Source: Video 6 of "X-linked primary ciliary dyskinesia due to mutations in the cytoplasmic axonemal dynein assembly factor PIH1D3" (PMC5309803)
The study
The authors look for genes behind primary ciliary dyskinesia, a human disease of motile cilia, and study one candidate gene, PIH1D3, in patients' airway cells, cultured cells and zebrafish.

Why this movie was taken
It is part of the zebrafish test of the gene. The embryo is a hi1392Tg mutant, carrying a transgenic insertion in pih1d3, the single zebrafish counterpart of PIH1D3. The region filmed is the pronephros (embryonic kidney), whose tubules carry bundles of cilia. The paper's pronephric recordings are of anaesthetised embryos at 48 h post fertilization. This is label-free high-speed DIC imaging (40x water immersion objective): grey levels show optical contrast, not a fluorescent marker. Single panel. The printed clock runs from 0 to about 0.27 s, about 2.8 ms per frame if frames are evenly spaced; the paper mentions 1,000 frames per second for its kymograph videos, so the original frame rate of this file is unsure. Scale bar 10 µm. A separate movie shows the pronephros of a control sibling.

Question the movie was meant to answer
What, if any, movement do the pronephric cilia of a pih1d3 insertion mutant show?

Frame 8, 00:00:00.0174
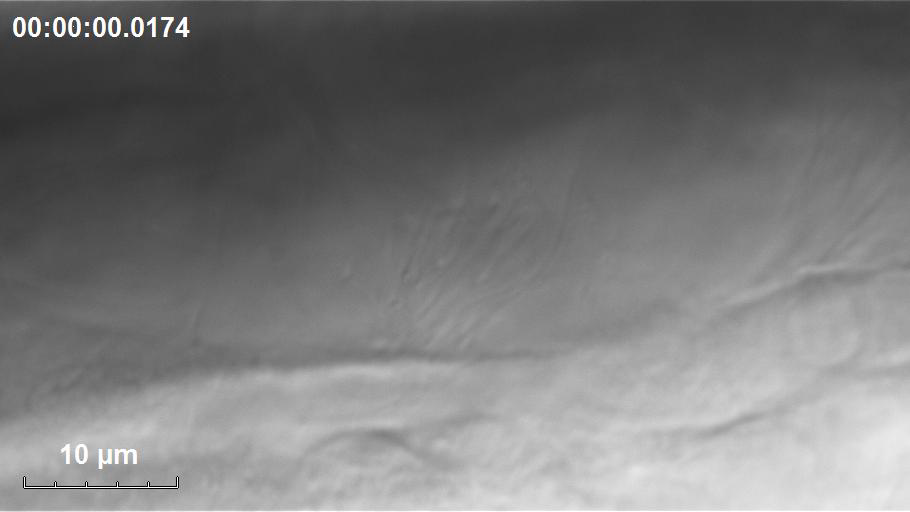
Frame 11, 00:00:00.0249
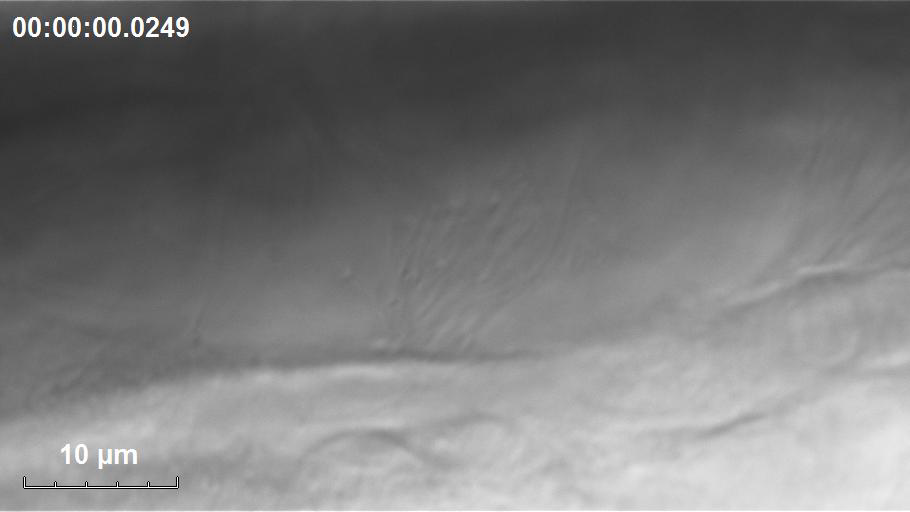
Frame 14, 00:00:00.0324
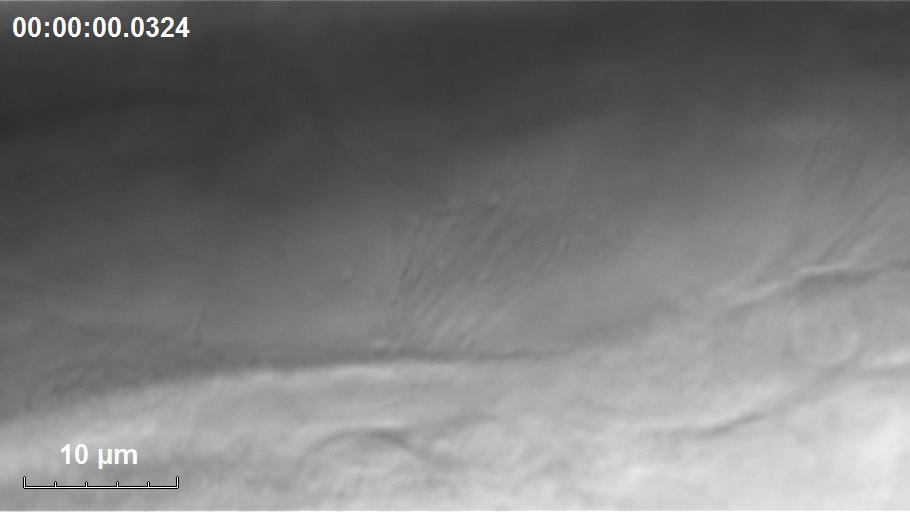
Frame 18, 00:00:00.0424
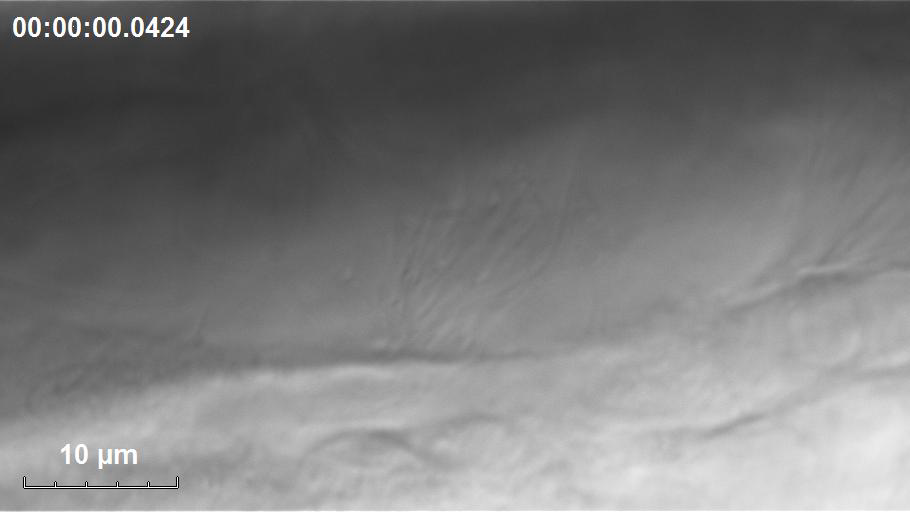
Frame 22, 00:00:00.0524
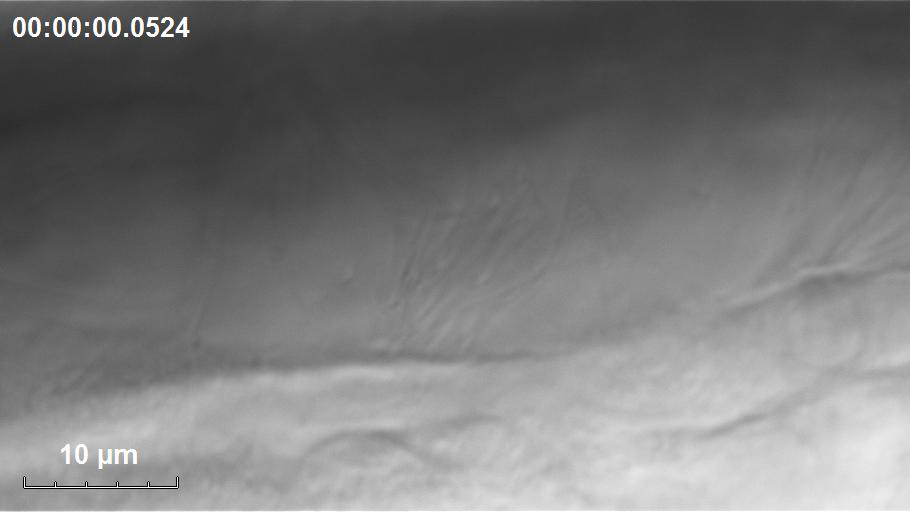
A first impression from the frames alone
A few filaments bend slowly and repeatedly beside paralysed tufts in a pih1d3 mutant. Seen: a compact point runs toward the base of the fine cilium along the same line five times, crossing one place near 0.035, 0.090, 0.150, 0.224 and 0.274 s. It moves at about 0.3 mm/s, while the main shafts of both tufts make no stroke. The mean rate is about 17 Hz, against 65-69 Hz in the control sibling's tufts. Known: zebrafish twister mutants had only immotile cilia in Kupffer's vesicle, and their sperm kept some inner arms (PMC6008050). Inference: some pronephric cilia keep a reduced motor set, from residual Pih1d3 or from inner arms that do not need it. A cilium on a neighbouring cell outside the focal plane could also be responsible.

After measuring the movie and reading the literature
A few mutant kidney cilia still beat slowly
In one zebrafish embryo lacking a motor-assembly gene, most of the kidney cilia in view barely move, but at least two thin ones keep bending about 17 times a second, roughly four times slower than in a normal sibling, as the source paper already shows.

Limits first. This is one embryo, one focal plane and 0.27 s. No mover's base was traced, there is no second mutant kidney movie, and cause and motors are untested.

Normal zebrafish kidney cilia beat fast and together. In this pih1d3 insertion mutant most stand nearly still, and the question was whether a few slow movers are real.

They are. The embryo drifts by a few pixels, all tissue together. Once that is removed, thin filaments bend in the lumen. The 'compact point' is the hook of a bent filament. It travels along one line at 0.26-0.37 mm/s in 5 of 5 tracked passes, at 36, 91, 151, 226 and 276 ms, a mean of 16.7 Hz. A second filament, on the edge of the central tuft, flashes about five times at roughly 18-19 Hz. A third sweeps once. So two filaments repeat.

The claim that the tufts make no stroke is too strong. The edge filament belongs to the central tuft by position, and the right tuft trembles by 0.36 pixel sd, with a 14 Hz peak, independently of the wall. It supplies 347 of 704 slow pixels. The tuft core moves only about 0.02 um sd.

The file has faults: identical frames out of order, torn frames and clock gaps. Times in frames 60-87 are uncertain by about 22 ms. Passes 1, 2 and 5 lie in clean frames.

The control sibling peaks near 67 Hz and has 0 of 53,924 active pixels dominated by 12-25 Hz, though fast tufts could hide a slow cilium. My first olfactory registration failed; corrected, that mutant movie shows no long bending filament.

Slow active beating of a few cilia is the best explanation, about 85%. Passive dragging stays possible: in the first three passes the edge filament leads the dot by only 4-11 ms, and the right tuft trembles at a similar rate. Against it stand sharp local bends and a nearly still core.

The motor basis is inference. pih1d3 mRNA is present at the 4-cell stage in wild type, and twister null sperm keep some inner arms, yet all their Kupffer's vesicle cilia were immotile. The movie cannot choose.

The finding is already published in the source paper. Its Fig 4 legend reports 'an occasional cilia showing retained reduced beating', and panel d plots one; I read seven peaks, about 14.7 Hz. Supplementary Figs 9-11, all viewed, add no beating data. What is left is a rate, a bend shape and a hook that appears to move toward the wall, which a single plane cannot settle. Ordinary and already reported.

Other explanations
1) Passive dragging by flow or by unseen movers out of focus (about 10%). For: few filaments, one plane, and the right tuft trembles near the same rate. In the clean early passes the edge filament leads the dot by only 3.8, 6.5 and 11.4 ms, so the two are near in phase there and a shared driver is not excluded. Later lags (42, 29 ms) differ, but the 42 ms one is in the damaged frames. Against: sharp local bends, a nearly still core, no fast driver seen.
2) Drift, stage vibration or heartbeat (<3%): movement is relative to registered tissue; the wall residual is 0.05-0.09 px sd.
3) Duplicated or torn frames (<2%): defects real, but passes 1, 2 and 5 lie in clean frames.
4) Particle running along a cilium (<2%): the point is a filament hook, and about 280 um/s is far above motor transport (general knowledge).
5) Tip-to-base bend travel as a special waveform: seen only in projection toward the wall; the base is not traced, not decidable.

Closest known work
PMC5309803 (source, opened): same mutant, organ and phenomenon, plotted in Fig 4d. Left as new here: only a number for the rate, the shape of the bend and the slight tuft tremor.
PMC6008050 (opened): zebrafish twister nulls; almost all sperm immotile, a few beating at lower frequency with disturbed waveform; outer arms and IAD c missing, IAD g and d reduced; all Kupffer's vesicle cilia immotile, which speaks against residual beating being general. The pronephric passages read give gene expression and duct expansion, not beating.
PMC8393663 (opened): normal zebrafish olfactory and Kupffer's vesicle cilia, including immotile ones; no pih1d3 mutant or pronephric rate in the passages read.
PMC3555744: search result only, not opened.

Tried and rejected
First registration failed on a software argument, redone. My first olfactory registration did not work: its box held the fixed scale bar, and the tissue still jittered by about 1.5 px at a 7 Hz peak. Redone with the bar excluded, shift sd is about 3 px and the placode is almost still, apart from a small cluster near (490,370) and frame artefacts. The a check statement is replaced. The dot at frames 65 and 78 was not counted: these copy or nearly copy 60 and 84. My earlier argument that variable lags exclude a shared flow pulse is withdrawn as too strong.

